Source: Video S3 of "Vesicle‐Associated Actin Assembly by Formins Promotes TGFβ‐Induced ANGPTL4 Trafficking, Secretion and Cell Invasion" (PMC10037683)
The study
The authors use MCF10A human breast epithelial cells to test whether the formin FMNL2, a member of a protein family that nucleates and elongates actin filaments, has a role in the TGFβ response, including invasion and the trafficking and secretion of the secreted glycoprotein ANGPTL4.

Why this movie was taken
It is a close-up of one ANGPTL4-containing vesicle in a living cell. The cells are FMNL2 knock-out cells re-expressing FMNL2-GFP (green), transfected with ANGPTL4-mCherry (magenta) and actin-chromobody SNAP, a nanobody probe for endogenous actin (white), and treated with TGFβ for 24 h. Single merged panel, super-resolution structured illumination microscopy. The text gives acquisition at 19 frames per second over 3 min; the printed clock (m:ss) here runs from 0:00 to 0:26 over 60 frames, so the file is probably an excerpt with fewer frames. The scale bar is labelled 0.1 µm in the frames, although the legend says 200 nm.

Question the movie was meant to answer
Where and when are the FMNL2 and actin signals seen relative to the ANGPTL4 vesicle, and how do they change over time?

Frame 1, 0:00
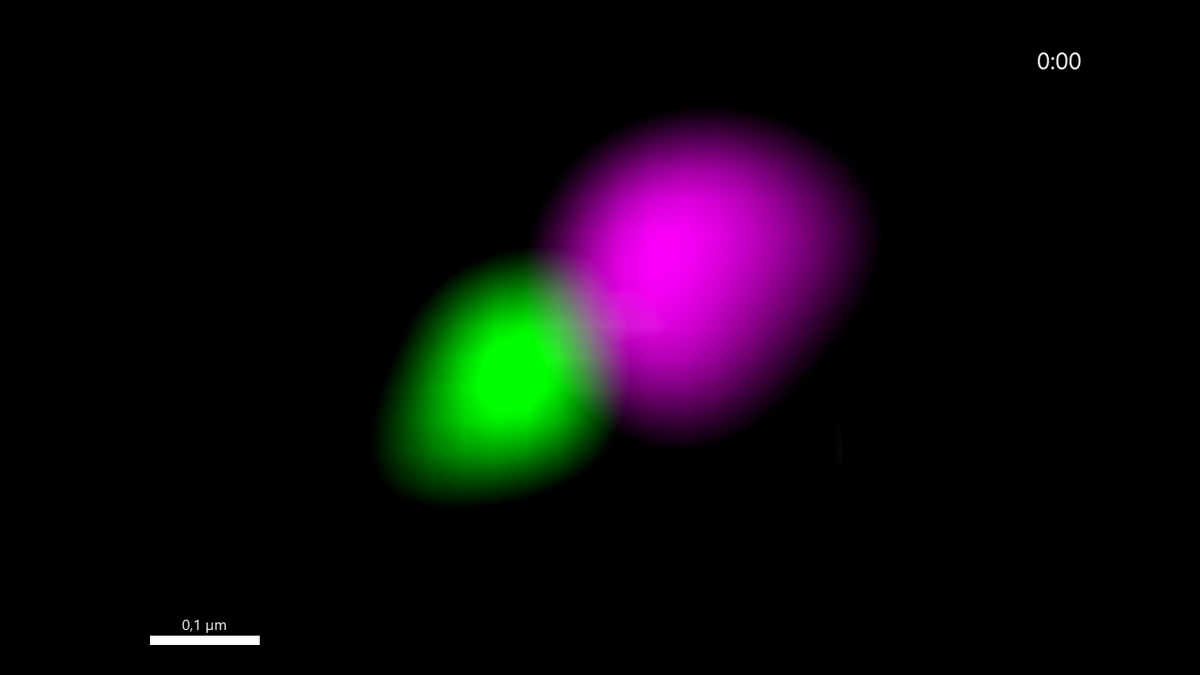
An ANGPTL4 carrier sits beside a compact FMNL2 patch, with little sign yet of an actin assembly around it. ANGPTL4 is a secreted glycoprotein, so its mCherry tag should mark the vesicle lumen, while FMNL2 works on the cytosolic side. In other work, this formin attaches to membranes through an N-terminal myristoyl group, is released from autoinhibition with help from Cdc42, and then nucleates or elongates filaments from profilin-bound actin. Such filaments could push a vesicle, tether it or carry it along myosin tracks. TGFβ drives these epithelial cells toward an invasive, secretory state, and the movie asks whether FMNL2 and actin meet this cargo, and in what order.

Here FMNL2 is concentrated to one side of the vesicle rather than coating it, and overlaps only its near edge. By the printed bar the ANGPTL4 signal spans roughly 0.3 µm, close enough to the resolution limit that its outline need not be the membrane's true shape. The pale overlap can arise simply from FMNL2 and ANGPTL4 signals adding together; a faint extra patch at the contact may be a little actin. One frame shows proximity, not binding, and FMNL2 could be on the vesicle, on a neighbouring membrane or just passing.

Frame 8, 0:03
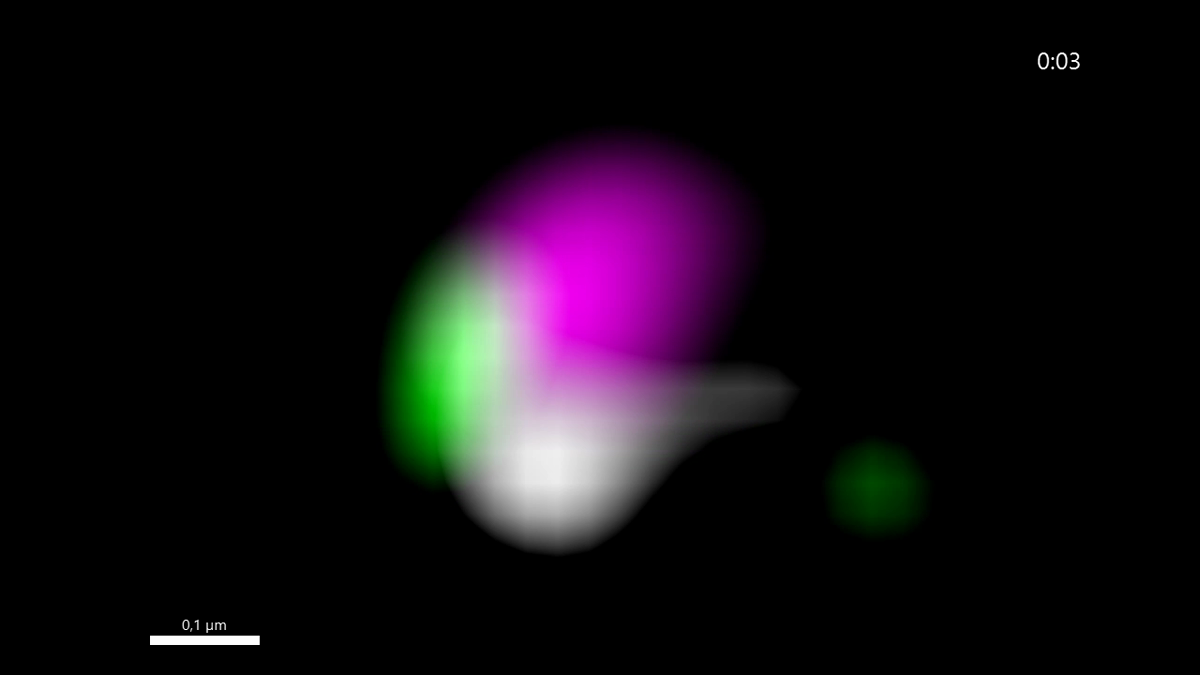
Actin now gathers beside the FMNL2 patch and against the ANGPTL4 vesicle, in two bouts. Within the first second a thin actin streak crosses the vesicle's near edge and flank, then largely fades, supporting the earlier hint of actin at the contact. Around 0:02 a small cluster appears in the cleft between FMNL2 and the vesicle, with separate specks off the vesicle's far end and flank; by 0:03 the cluster is a bright wedge with an arm along the vesicle. This actin extends beyond the overlap, so it is not just the other two signals adding.

FMNL2 was there first. Its patch looks narrower from the start because the vesicle slides over its inner side, but it clearly dims only as the cluster grows, as expected if it seeds or elongates filaments locally. In vitro, FMNL2 adds about 45 subunits per second, roughly 0.1 µm [PMC5364437], so local assembly is plausible, but actin seen about 0.3 µm away earlier could also have moved in. A faint second FMNL2 spot appears just beyond the arm at 0:03, perhaps a separate small pool.

The vesicle shifts just under 0.1 µm toward the FMNL2 side, starting before the wedge, so a push by it is not shown.

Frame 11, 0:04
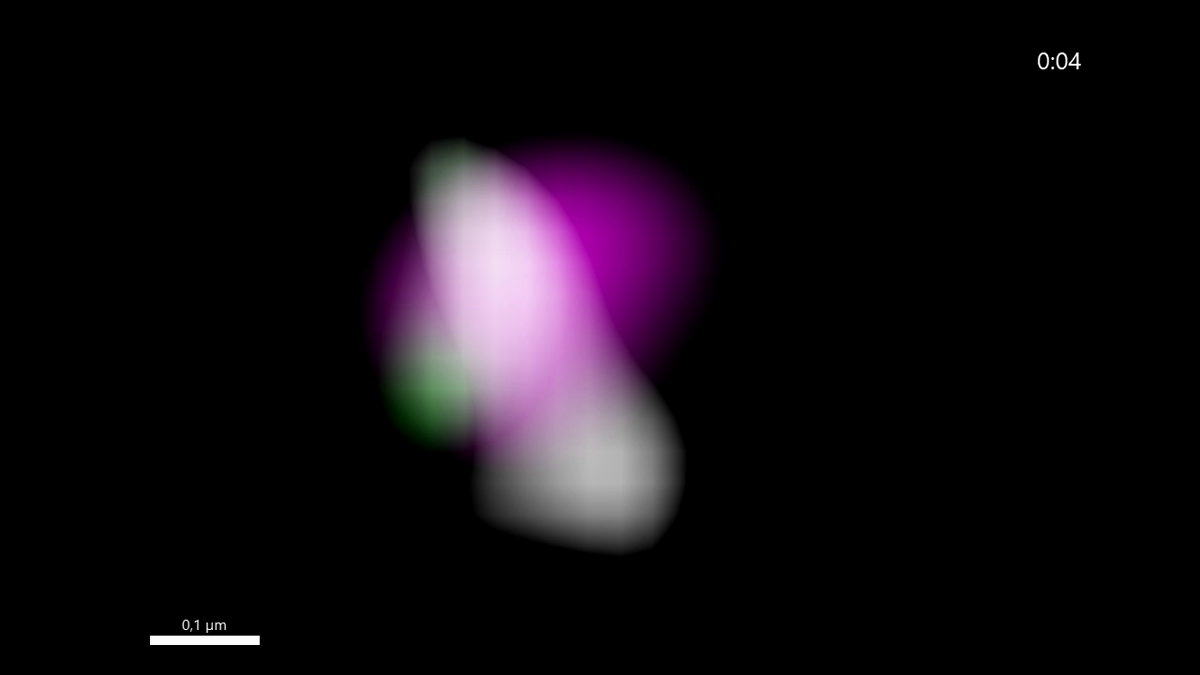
Actin now spreads from the cleft across the ANGPTL4 vesicle, turning a one-sided wedge into a roughly 0.4 µm bar along its FMNL2-facing side. The flank arm is lost while a thin arm briefly pokes past the vesicle's far end; then actin strengthens over the vesicle as the original wedge dims, leaving two linked foci. Reaching the far end in under half a second would need growth near 0.7 µm/s, fast for filaments extending from one seed. An actin speck already sat just off that end at 0:02 to 0:03, so the wedge more likely joined existing filaments, though several short filaments or sliding remain possible.

The main FMNL2 patch shrinks and fades, while a faint FMNL2 tint appears at the bar's far tip. FMNL2 may be moving with growing barbed ends, but release and new recruitment would look the same, and overlapping signals hide how much lies within the bar. ANGPTL4 dims and moves about another 0.05 µm in the same direction as before, now lying over the FMNL2 site. A pull toward that side is possible, with tilt or a focus change adding to the dimming; secretion is not shown.

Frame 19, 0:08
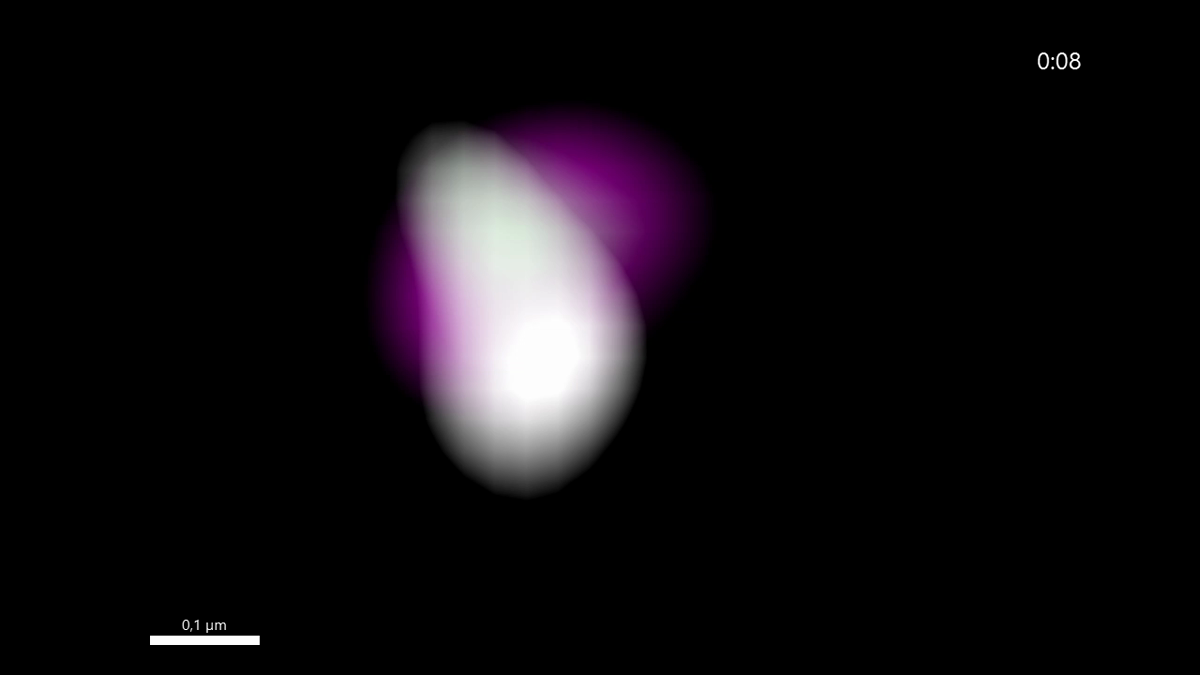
FMNL2 now changes sites on the ANGPTL4 vesicle while actin becomes the densest so far and is remodelled end to end. Actin first strengthens over the vesicle toward its far end, and by 0:05 FMNL2 caps that tip, thinning again over the next second. Meanwhile the original FMNL2 patch fades and is gone by 0:07. This firms up the earlier faint tip signal and fits a formin riding growing barbed ends. The two FMNL2 sites coexist without a visible transfer between them, so loss at one and recruitment at the other is equally plausible.

Actin then brightens at the opposite end, beside the vesicle, as the far-end focus dims. By 0:08 actin refills the middle, leaving a shorter, broader teardrop of about 0.35 µm, with residual FMNL2 in its far half. So actin stays dense for about three seconds while almost no FMNL2 is visible, and its strongest late focus lies away from what remains. That could come from sliding, bundling or another nucleator, or from filaments outlasting the formin that made them, though saturated actin could hide FMNL2 there.

The vesicle barely moves, so actin is probably holding or enclosing it rather than propelling it.

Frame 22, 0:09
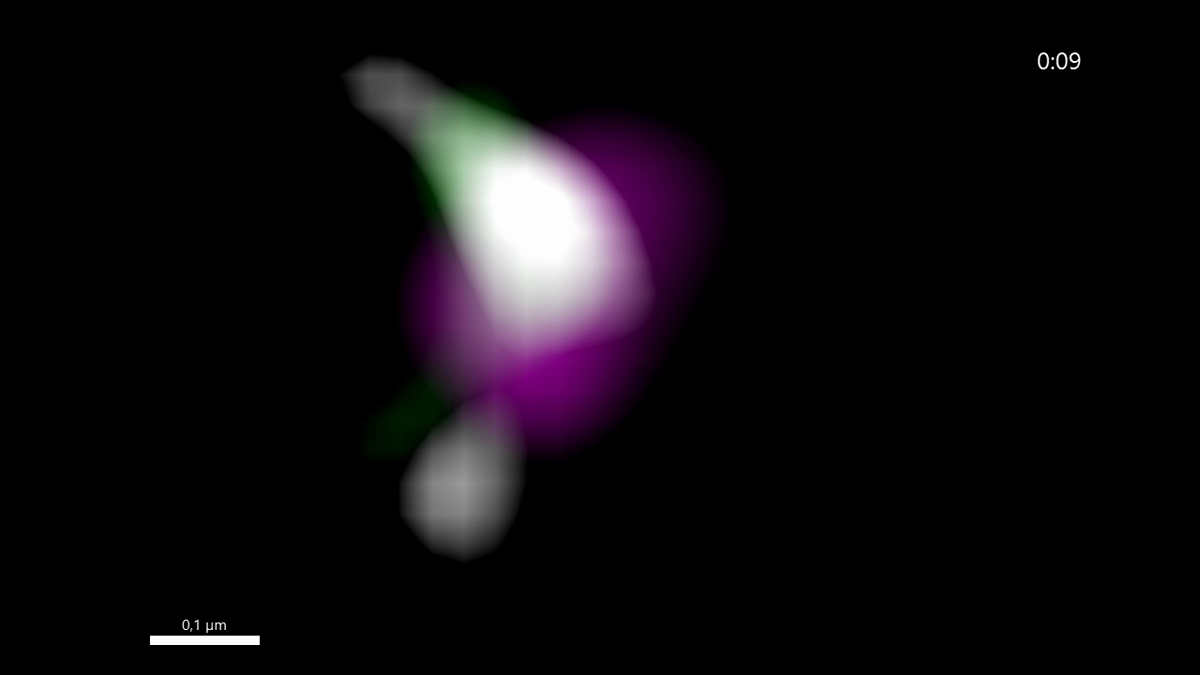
Actin is lost from the vesicle's near half and gathers beside FMNL2 at the far end. The near-end focus vanishes within half a second, while FMNL2 becomes clearer at the opposite end and spreads just past the actin edge. Actin over the far half was already dense at 0:08; it now brightens into a saturated focus over the vesicle next to FMNL2, even though total visible actin falls. Assembly beside FMNL2 would do this, but so would filaments swinging or sliding across from the near half, so FMNL2 does not clearly lead here. The earlier separation of the two does look transient.

A thin actin arm now reaches about 0.1 µm beyond FMNL2. This weakens the idea that FMNL2 rides the outermost tip: it may instead be anchored at the membrane, holding barbed ends while filaments are pushed outward, or bind along a bundle.

A separate actin focus grows just off the near end, and only afterwards does a very faint FMNL2 patch show nearby. Actin leads there, so another nucleator or incoming filaments are possible. ANGPTL4 stays in place, partly uncovered by actin loss, with no sign of release.

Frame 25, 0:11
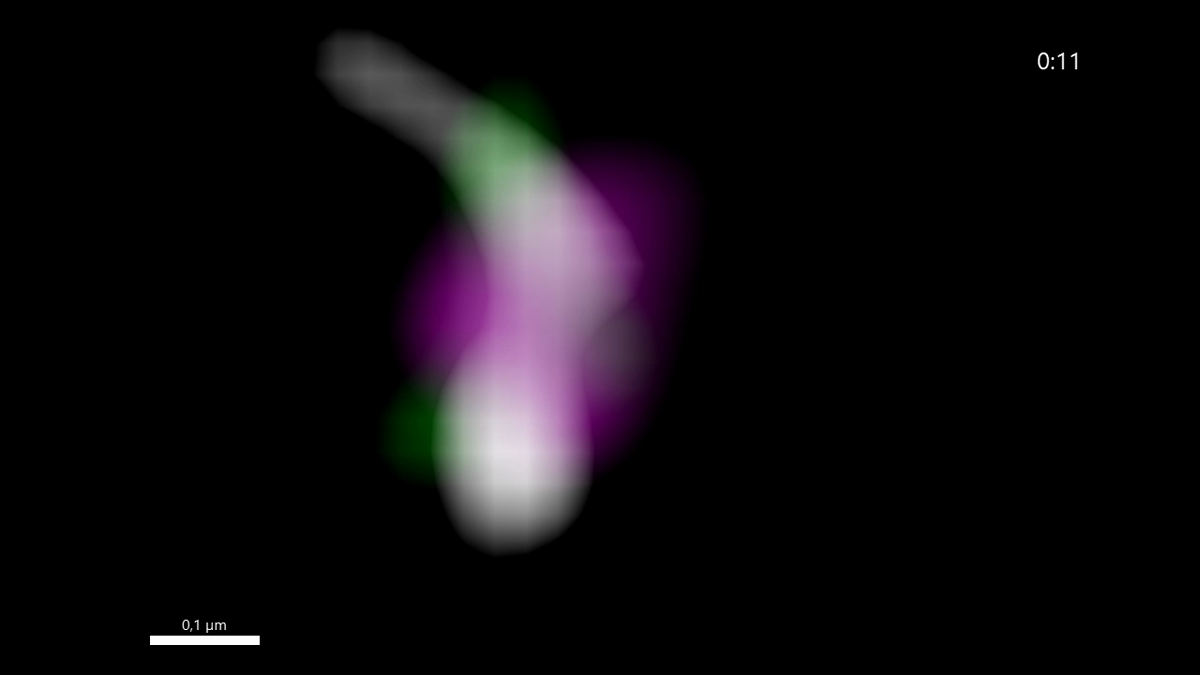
Actin now bridges the whole ANGPTL4 vesicle, joining two FMNL2 sites in one curved strand about 0.5 µm long. The separate near-end focus first links to the actin over the vesicle by a thin neck. The far-end focus then dims sharply, and by 0:11 the near end brightens strongly. This could be local assembly at one end with disassembly at the other, or filaments sliding along the vesicle.

FMNL2 at the near end persists as a faint patch while actin there is weak, then strengthens as actin builds. The main actin rise there thus follows FMNL2's arrival, softening the earlier case for another nucleator. At the far end, FMNL2 remains as actin dims, so its presence alone does not sustain dense actin. By 0:11 a third, weak FMNL2 patch lies over the vesicle's outer flank, beside the strand, where its overlap with ANGPTL4 makes it easy to mistake for actin.

The arm beyond FMNL2 nearly vanishes and returns within a second along the same line. A remnant at its tip suggests a filament moving through focus rather than regrowth. ANGPTL4 drifts 0.03 to 0.04 µm toward the end where actin brightens, which fits a light pull or a hold by this actin better than a push from it.

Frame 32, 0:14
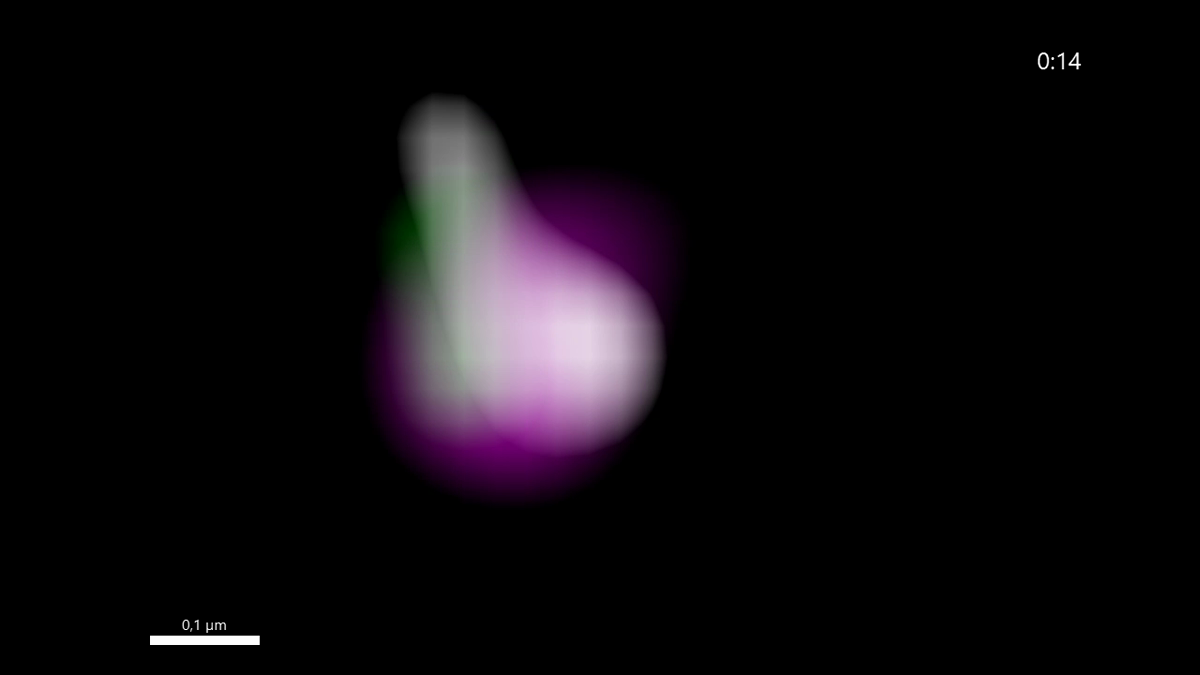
Actin now collapses from an end-to-end strand into a compact mass on the ANGPTL4 vesicle, then concentrates on its outer flank. The near-end focus draws onto the vesicle first, leaving the near FMNL2 patch outside it; that patch then fades away by 0:13. The long arm beyond the far-end FMNL2 briefly thickens, then vanishes within about a second, through disassembly, retraction or loss of focus. FMNL2 there nearly disappears while the arm is thick and returns as it goes.

The weak FMNL2 patch on the outer flank lasts until about 0:12, and by 0:13 actin builds a bright focus in the same place. FMNL2 was therefore on that flank about a second before dense actin, as expected of a local nucleator, though filaments collapsing inward could also have gathered there.

By 0:14 FMNL2 forms a band along the vesicle's other side, and a fresh actin arm reaches about 0.1 µm beyond its end. The arm points differently from the old one, suggesting a new or swivelled filament. Over the vesicle the band is mainly FMNL2 rather than actin, which fits several formins along a membrane or filament better than one tip cap.

ANGPTL4 drifts about 0.04 µm farther toward the near end by 0:12, then settles and looks rounder, with no sign of release.

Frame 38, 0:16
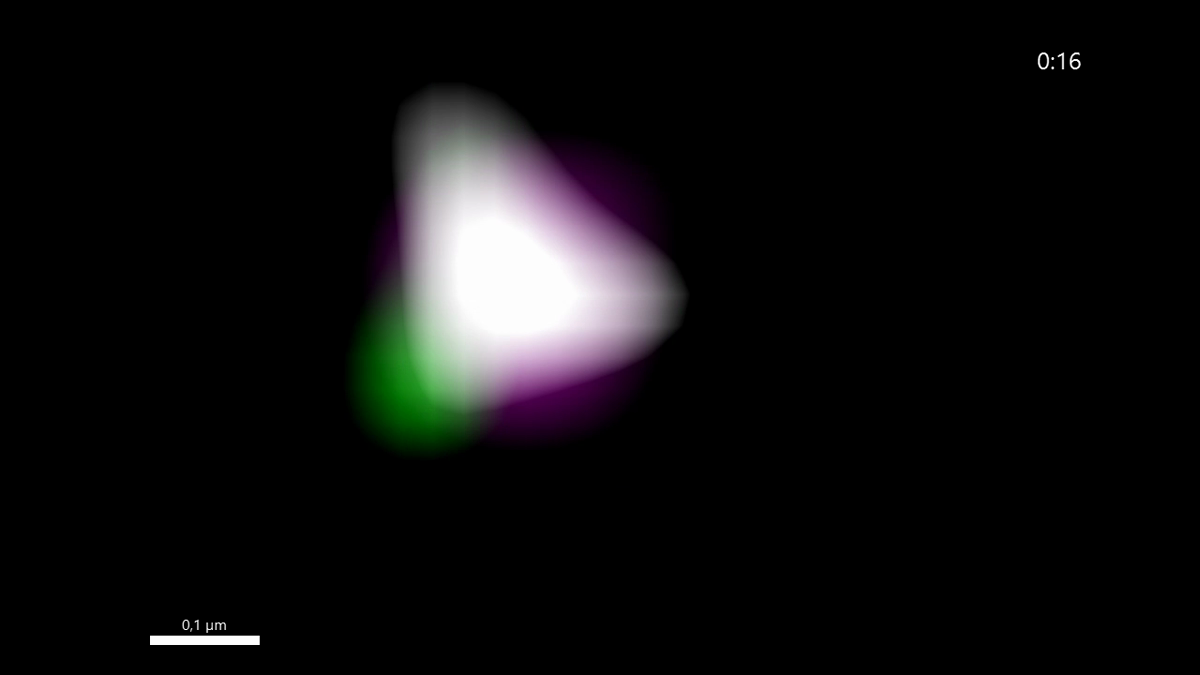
FMNL2 now loads along its band and out past the vesicle's far end, and a new burst of actin follows over the same track. FMNL2 first strengthens along the band; by 0:15 the actin arm has withdrawn, yet FMNL2 remains as a streak nearly 0.4 µm long reaching beyond the vesicle. Within about a second actin re-extends along it, brightens strongly, then spreads over the ANGPTL4 vesicle as a saturated wedge.

This is a clear case of FMNL2 preceding dense actin, as expected if it nucleates or elongates filaments there, although a thinner actin arm had briefly lain on this line at 0:14 and remnants could have reseeded it. That the streak persists without visible actin makes a membrane-bound pool more likely than binding along a filament: FMNL2 may line a thin membrane tubule, or sit on filaments too sparse for the chromobody to show.

As actin peaks, FMNL2 separates into a tip and a base. The tip is gone by 0:16, leaving a compact patch at the vesicle's edge, outside the densest actin. ANGPTL4 shifts only about 0.05 µm. Its uncovered rim is at its dimmest so far, which could be tilt or a focus change, and no release is evident.

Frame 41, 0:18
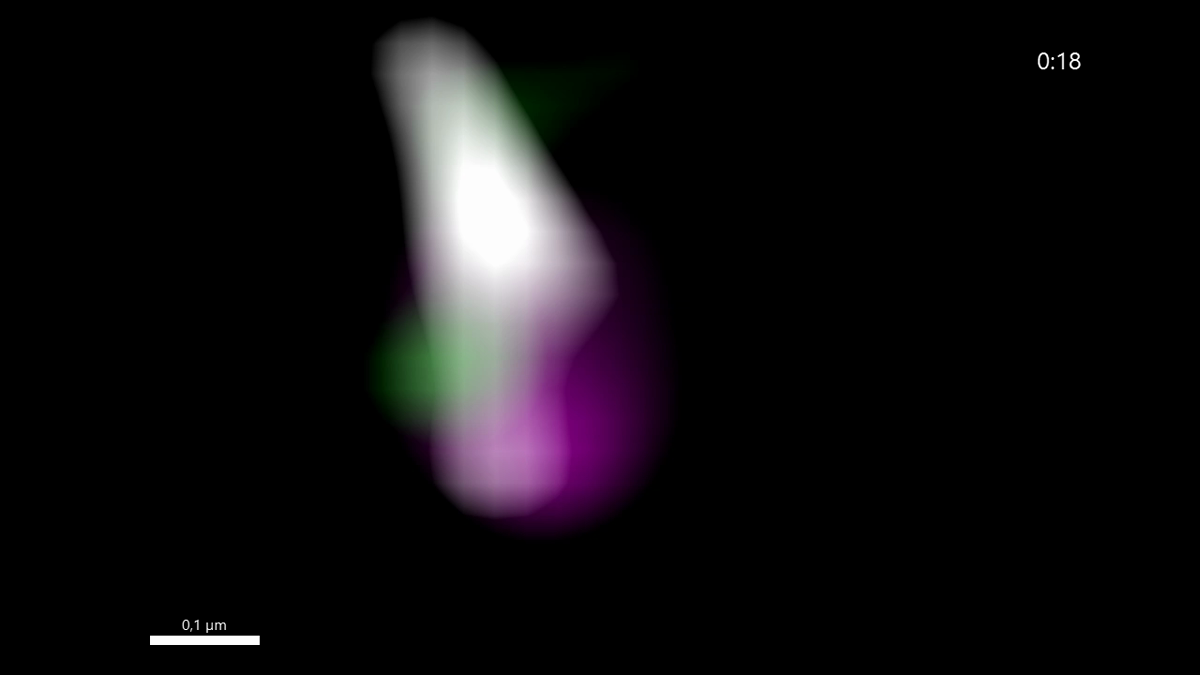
Actin now regrows through the FMNL2 patch left at the ANGPTL4 vesicle's edge, turning the broad wedge into a strand about 0.45 µm long. The wedge first withdraws from the flank away from FMNL2 and draws back from the patch. Actin then extends into the waiting patch and, by 0:18, about 0.1 µm beyond it over the vesicle, while the other end lengthens outward past the vesicle. Both ends advance at roughly 0.1 to 0.2 µm/s, within reach of formin-driven elongation, though stretching or sliding of existing filaments would look similar.

FMNL2 again precedes actin at this site, but stays behind as the strand passes it and partly overlaps it. That favours an anchored or side-bound pool over a rider on this tip. A very faint FMNL2 streak appears beside the outer arm, too weak to interpret alone.

ANGPTL4 shifts nearly 0.1 µm away from the densest actin as the strand lengthens. A push is possible, but rotation or uncovering of the vesicle could contribute.

